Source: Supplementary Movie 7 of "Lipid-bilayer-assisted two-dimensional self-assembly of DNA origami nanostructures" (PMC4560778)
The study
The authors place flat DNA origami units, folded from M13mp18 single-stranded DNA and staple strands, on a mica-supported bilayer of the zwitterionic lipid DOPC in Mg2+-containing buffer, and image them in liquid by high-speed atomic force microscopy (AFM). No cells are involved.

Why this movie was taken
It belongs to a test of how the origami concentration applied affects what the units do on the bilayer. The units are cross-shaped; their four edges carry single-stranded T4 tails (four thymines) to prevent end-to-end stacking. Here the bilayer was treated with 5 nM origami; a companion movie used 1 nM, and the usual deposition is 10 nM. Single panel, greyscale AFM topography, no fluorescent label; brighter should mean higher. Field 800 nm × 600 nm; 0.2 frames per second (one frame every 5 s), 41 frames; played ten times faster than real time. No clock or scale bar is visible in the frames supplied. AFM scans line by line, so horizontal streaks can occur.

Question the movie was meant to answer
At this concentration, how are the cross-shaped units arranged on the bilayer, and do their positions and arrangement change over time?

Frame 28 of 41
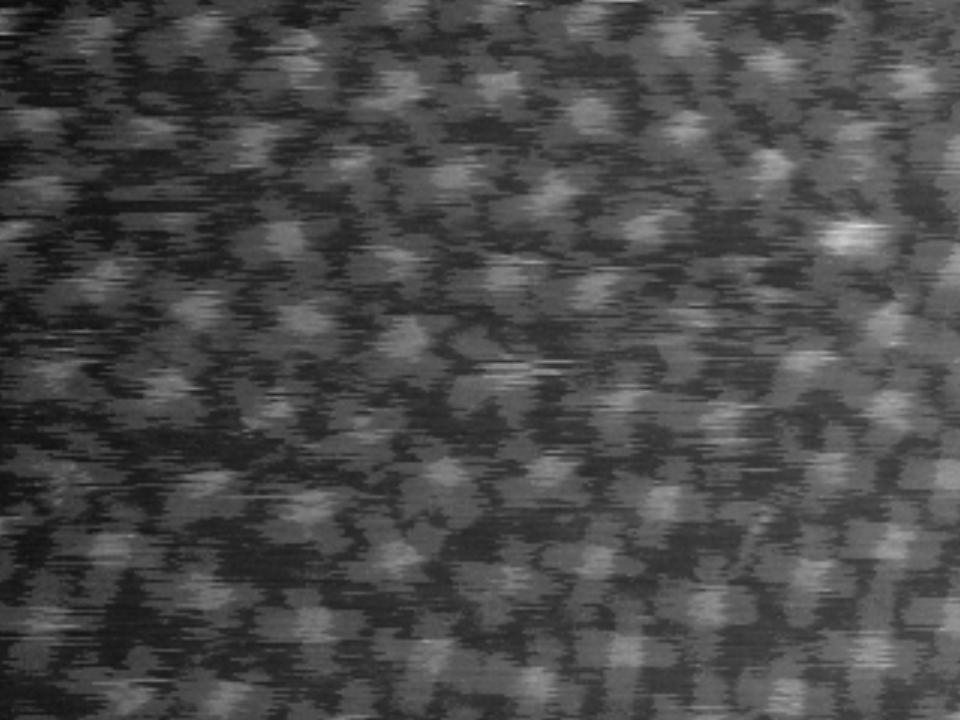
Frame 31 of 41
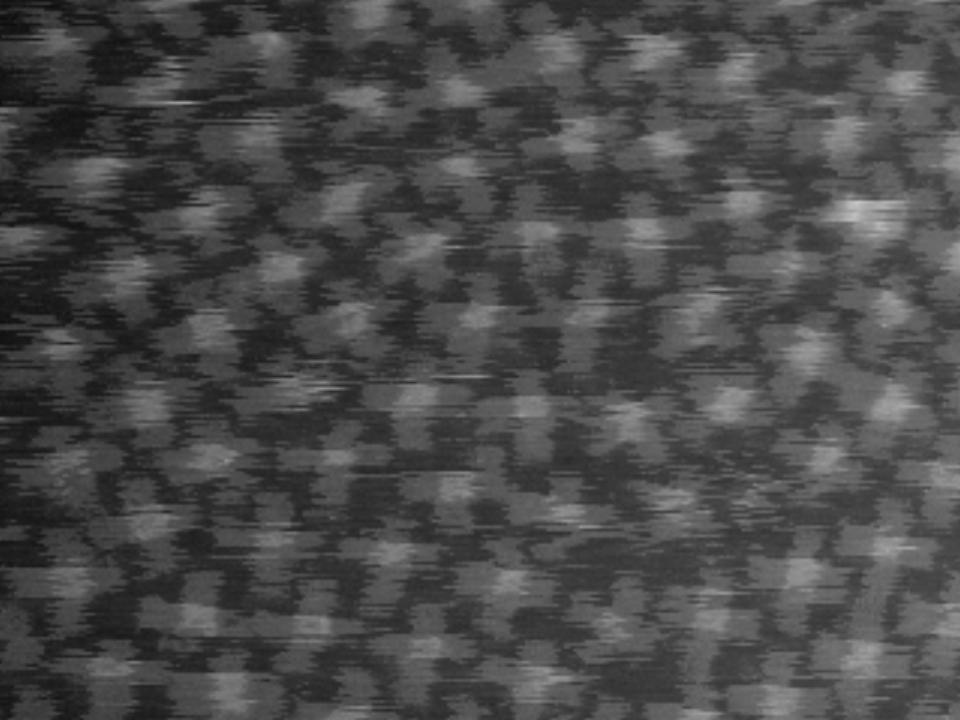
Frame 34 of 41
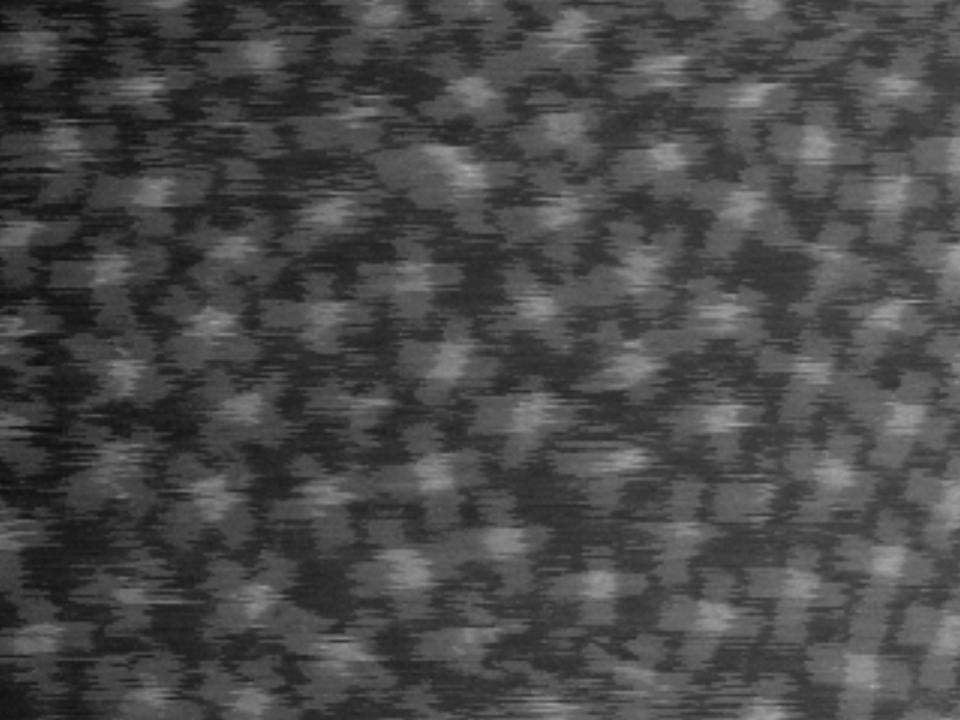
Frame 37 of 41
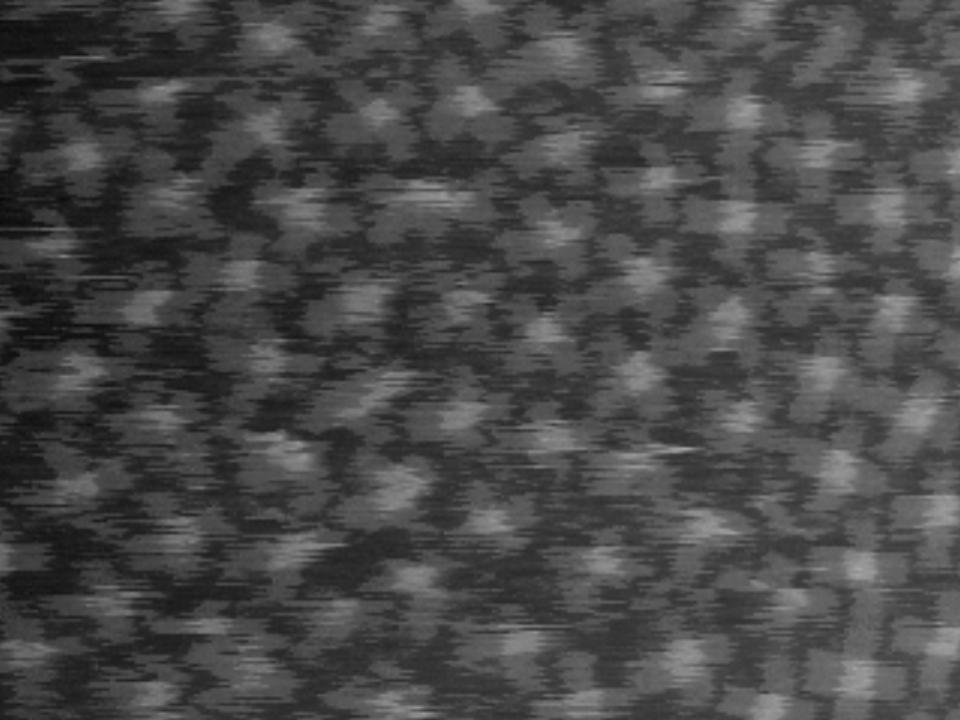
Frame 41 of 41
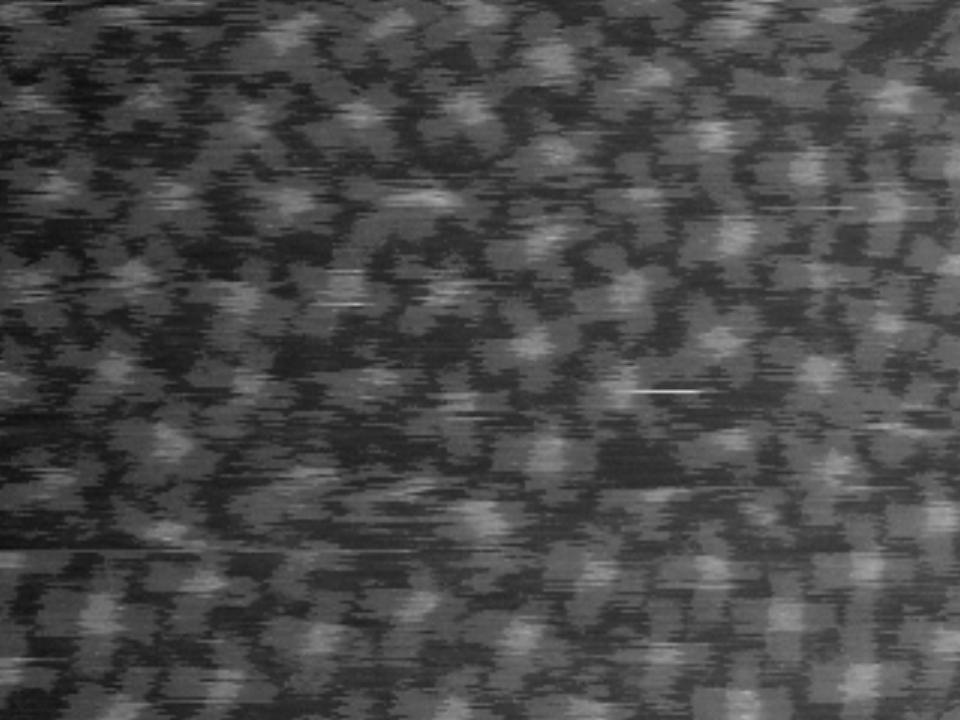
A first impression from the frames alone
The layer slows and a staggered domain locks in without obvious gain of units. Seen: the typical shift falls from about 20 nm per 5 s early on to about 10 nm. From frame 34 to 41, 33 of 62 crosses keep their sites, against at most four in equal stretches begun in the first 90 s. The count in view does not rise. Inference: at fixed density the crowd may anneal or age from a reshuffling fluid into nested packing whose arms block escape, rather than ordering because more units arrive. Stronger Mg2+-mediated adhesion or a gentler tip could also slow it.

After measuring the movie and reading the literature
One side of DNA layer stalls without crystallising
In one film of crowded cross-shaped DNA tiles sliding on a lipid membrane, 18 of 23 tiles on the right stopped changing places in the last 35 seconds against 1 of 16 on the left, without the right becoming measurably denser or more lattice-like than before.

What cannot be tested comes first: there is one 5 nM movie, no force record, no unscanned area and nothing after frame 41. The cause of the effect and its permanence stay open.

Cross-shaped DNA origami on a fluid bilayer were filmed between a dilute layer of fast units (Movie 6, 1 nM) and a finished staggered crystal (Movie 5, 10 nM). The first reader saw the layer slow and a staggered domain lock in on the right without more units.

The slowing is real, but part of its size is sliding: the image translates about 10 nm per frame early and 2 nm late. Measured against neighbours, which removes common motion, the step falls on the right from 13-16 to 6.6 nm, in the centre from 14-17 to 9.7 nm, and stays at 12-17 nm on the left. From frame 34 to 41, 18 of 23 crosses on the right keep their sites, 5 of 22 in the centre and 1 of 16 on the left. Best-shift image comparison agrees, and none of 18 early runs reaches the late right value. A bottom-right patch holds from frame 28, the upper right from 34, the lower right and centre from about 37.

"Domain" needs narrowing. Fourfold order on the right is 0.44 early and 0.45 late, against 0.91 in Movie 5, and neighbour arm alignment is 0.40 and 0.38. Yet crosses that stay are better aligned than those that move, 0.42 against 0.14. That only equals the early mobile layer and may reflect blur, but a small nucleus cannot be ruled out.

Density does not explain the pattern. Area per unit on the right changes by about 1% (p = 0.29), and the centre dilutes while slowing. Corrected for scanner distortion, crosses that stay have the same area as those that move, 1.172 against 1.185. Position across the field predicts staying; area does not.

Two causes remain close. Arm-to-arm caging (about 40%) fits the interlocked arms and the rise in bridged pairs, a measure weakened by blur. Anchoring at or beyond the bottom-right corner (about 35%) fits the place where it starts; bare-mica holes that fix origami occur in other samples of the paper, though none is visible here. The two can combine.

The paper calls this concentration random movement and prints six early frames. On mica, slow annealing and low-mobility arrest are known, with order rising with coverage. This is a single-movie case of a known kind of behaviour, not an established glass.

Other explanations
1) Anchoring at a still patch, membrane defect or mica edge at or beyond the bottom-right corner, with neighbours caged against it: about 35%. FOR: the corner holds first and longest; staying depends on position, not density; Supplementary Fig. 9 shows that bare-mica holes occur in such bilayers and hold origami fixed and disordered, though in other samples. AGAINST: no hole or height step is seen in this field. It can combine with arm caging.
2) Compaction or arrivals from outside the view: about 10%. Density change on the right is not significant (p = 0.28-0.29) and does not track similarity (rho -0.07). A closed edge outside the view cannot be excluded.
3) Stage drift settling, or a still area drifting in: about 5%. It explains part of the raw fall, not the drift-free regional difference; the corner patch moves only about 22 px from frame 28 to 41 while the other patches settle inside the view.
4) Gentler tip, set-point or slow Mg2+ adhesion: about 10%. A global change should also slow the left, which did not change. Contrast rose only from 70.6 to 74.9. A local force gradient is not excluded.
5) Annealing into the Fig. 5 lattice: disfavoured, as order on the right stays at its early value. A small early nucleus cannot be excluded, given the better alignment of the crosses that stay.

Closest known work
Nearest opened: PMC4560778 (source; same movie, called random movement, no time course). PMC9853508 (opened in part, review): on mica, order of triangle layers rises fast until a closed monolayer, then slowly, and too little Na+ leaves mobility too low to anneal defects. Same: slow dense layers and arrested defects. Differs: mica, triangles, order rises with coverage. PMC12058615 (opened in part): HS-AFM of triangles on mica; order follows coverage and saturates; continuous scanning had little effect on order at 20 min. PMC9268156 (opened in part, review): excluded-volume packing of crosses, and mobility restricted by solid-ordered lipid. PMC7496922 (tip effects): abstract only, a lead. What is left as new: on a DOPC bilayer, a regional slowdown in time beside a still-mobile region, without a measured gain in density or order, in one movie.

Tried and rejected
Whole-frame correlation at zero shift: dominated by early translation. Left-right density difference as cause: mostly scanner distortion. Row-to-row jaggedness as a mobility measure: right falls only 0.144 to 0.125, left 0.161 to 0.155, too weak alone although it ranks 1, 5 and 10 nM correctly. Rise of fourfold or arm order on the right over time: none. Local density as driver: none over time or among individual crosses. Went against my first reading: crosses that stay are better aligned than those that move, and staying follows position rather than area; I lowered caging from 50% to 40% and raised anchoring to 35%. Not tested: force, raw heights, unscanned area, permanence.

